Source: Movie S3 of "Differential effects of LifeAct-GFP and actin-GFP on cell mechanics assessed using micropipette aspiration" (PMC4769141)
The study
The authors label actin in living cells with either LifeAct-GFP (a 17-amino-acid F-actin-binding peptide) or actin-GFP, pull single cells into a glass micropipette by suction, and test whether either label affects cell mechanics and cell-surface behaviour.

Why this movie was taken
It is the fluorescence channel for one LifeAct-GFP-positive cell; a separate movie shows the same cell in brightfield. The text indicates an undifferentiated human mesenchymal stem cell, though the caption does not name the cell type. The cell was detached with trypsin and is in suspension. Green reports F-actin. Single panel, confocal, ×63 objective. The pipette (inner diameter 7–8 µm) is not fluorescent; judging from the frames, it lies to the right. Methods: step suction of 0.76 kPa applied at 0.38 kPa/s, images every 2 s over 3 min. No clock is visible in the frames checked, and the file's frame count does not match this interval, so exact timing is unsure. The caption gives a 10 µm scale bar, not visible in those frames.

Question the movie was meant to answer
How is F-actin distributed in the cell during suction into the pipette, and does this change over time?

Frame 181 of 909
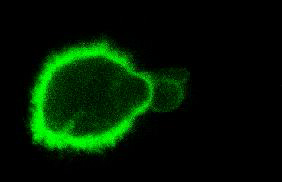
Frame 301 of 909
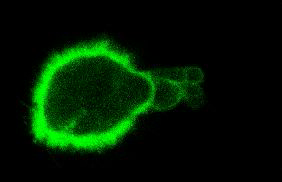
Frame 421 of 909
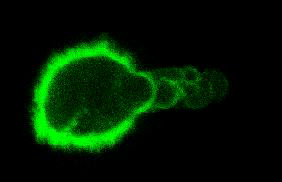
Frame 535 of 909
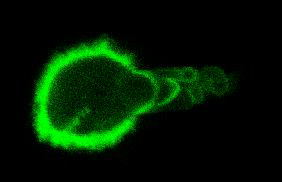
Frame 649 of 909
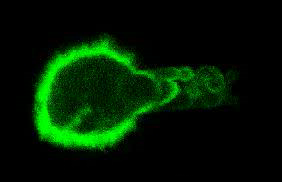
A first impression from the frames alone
The cell replaces its front cortex: the original arc fades while the first bleb's rebuilt rim becomes the dominant F-actin front. Seen: the original arc stays continuous but dims progressively. The first bleb's rim brightens into a thick crescent whose limbs join the side cortex, and the gap between the two narrows until they are barely separable. The cytoplasm does not dim, so general bleaching is unlikely. Known: blebs usually rebuild cortex, and old cortex left behind is reported to be degraded in some cells. Inference: cortex no longer covered by membrane, or relieved of load, disassembles while the newer cortex takes over. A structure that began as bleb repair would then become the permanent shell. Stretch-thinning of the old arc, or its forward merging into the crescent, remains possible.

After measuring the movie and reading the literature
Bleb's new actin shell overtakes the original one
In one stem cell sucked into a pipette, the actin layer at the original front thinned while the actin shell built by the first bleb thickened and overtook it; why this happens was not tested.

What could not be tested comes first: there is no membrane dye, photoconversion, z-stack or inhibitor, so the cause of the fading is open, and the stretch-corrected loss rests on one cell.

As suction draws this cell into the pipette, its front cortex bulges and the first bleb lifts off. The reader saw the old arc fade and the bleb's rebuilt rim become the brighter front. That is in the pixels. The arc's centre-line peak falls from 169 (f87) to 79 (f807), while the rim rises from 51 (f127) to 176 (f807); the rim stays ahead from f477. Side cortex, whole-image signal and cytoplasm are steady or rise, and the arc keeps its width to about f617, so bleaching and defocus are poor explanations.

Is the arc losing actin, or only stretched? A fixed-angle trace lets stretch explain everything (area x1.77, intensity x0.53), but its window grows as the arc moves. Between fixed pipette rows, area rises 14% while intensity falls to 0.46, leaving about half the in-plane content by ~f627. I favour net loss, but material points cannot be followed and local strain on the lower flank remains possible. The rim's gain is firmer: it shortens from 31.5 to 25 px while its content rises ~3.7-fold.

The proposed cause, that uncovered or unloaded cortex is dismantled, is not shown. Around f460-485 the rim separates from its neighbour and the lower wall, and newer blebs lie ahead. It appears internal, yet it brightens. That is one event. S4's first rim, once a second bleb forms beyond it, does not strengthen lastingly.

Arc fading appears in 3 of 3 LifeAct cells, in S4 only in the lower half. The lower-half S4 arc first rises from 55 to 63, then falls to 36, while the first rim rises from 12 to ~50. In S5 the base falls from 182 to 77, then recovers to 92, while cytoplasm stays ~40; a clump and later rims lie ahead, not a single first-bleb crescent. S7 does not resolve these structures.

The source paper reports new cortex in successive blebs, but in the text and Fig. 2 I examined it does not follow the old arc. PMC3439462 reports cortical breakdown and rebuilding under aspiration and already suggests detachment and loss of tension as the cause; Dictyostelium work reports dissipating actin scars. What is left as new is small: a measured, single-cell comparison of both shells in one tongue.

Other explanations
Stretch-thinning of the arc as the main cause: 0.22. For: fixed-angle area x1.77; fading greatest on the lower flank, where local strain cannot be excluded. Against: between fixed rows area rises only 14%, and from f400 grows 1.5% per 100 frames while intensity falls ~20%. 
Bodily forward transfer of arc actin into the crescent, main cause before f637: 0.12; a likely contributor later. For: the gap closes and the two join. Against: a separate valley remains at f647 (64 against peaks 92 and 155). Not tested by photoconversion. 
Defocus or z-shift: 0.05. Against: width unchanged to ~f617, side cortex steady. No z-stack. 
Bleaching or display scaling: 0.01. Against: whole-image, cytoplasm and side-cortex signals steady or rising. 
LifeAct redistribution without F-actin change: not excluded; cytoplasmic label does not fall, which argues against simple probe depletion.

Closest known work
Nearest: PMC3439462 (opened, passages): GFP-actin chondrocytes in micropipettes; leading-edge cortex breaks down or a bleb forms, then cortex gradually remodels in the bleb; breakdown is suggested to follow membrane detachment and loss of cortical tension, essentially the reader's mechanism. Differs: cell type, label, sudden breakdown, no comparison in the passages of an abandoned arc with the rim replacing it. Left as new: that side-by-side measurement, in one cell. 
PMC4255193 (opened, passages): same cell type and assay; new cortex reforms in the bleb, leading-edge intensity plotted; old cortex's fate not in the passages. 
PMC4769095 (opened, passages): LifeAct chondrocytes; leading-edge drop then recovery; multi-blebbing cells excluded as hard to trace. 
PMC6375592 (opened, passages): Dictyostelium; actin scar dissipates as new cortex assembles; no suction. 
PMC12699424 (abstract opening only): old cortex completely degraded as a new one forms. 
PMC4632591 (abstract opening only): reformed cortex pulls the bleb back. 
PMC9337749 (opened): passages returned did not settle this.

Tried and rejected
Fixed-angle arc tracing, which favoured stretch, was replaced by fixed pipette rows because its window widens as the arc moves; it is still reported as contrary evidence. Log-log fit of intensity against area (slope -5.85) not used as evidence of cause, since both simply change with time. A first left-cortex box showed a false decline because the cell drifts right; a tracked integral was flat. Arc values after ~f637 not used for loss. First line-scan script failed and was corrected. The search for an older Dictyostelium micropipette study returned nothing relevant, so no claim rests on it.

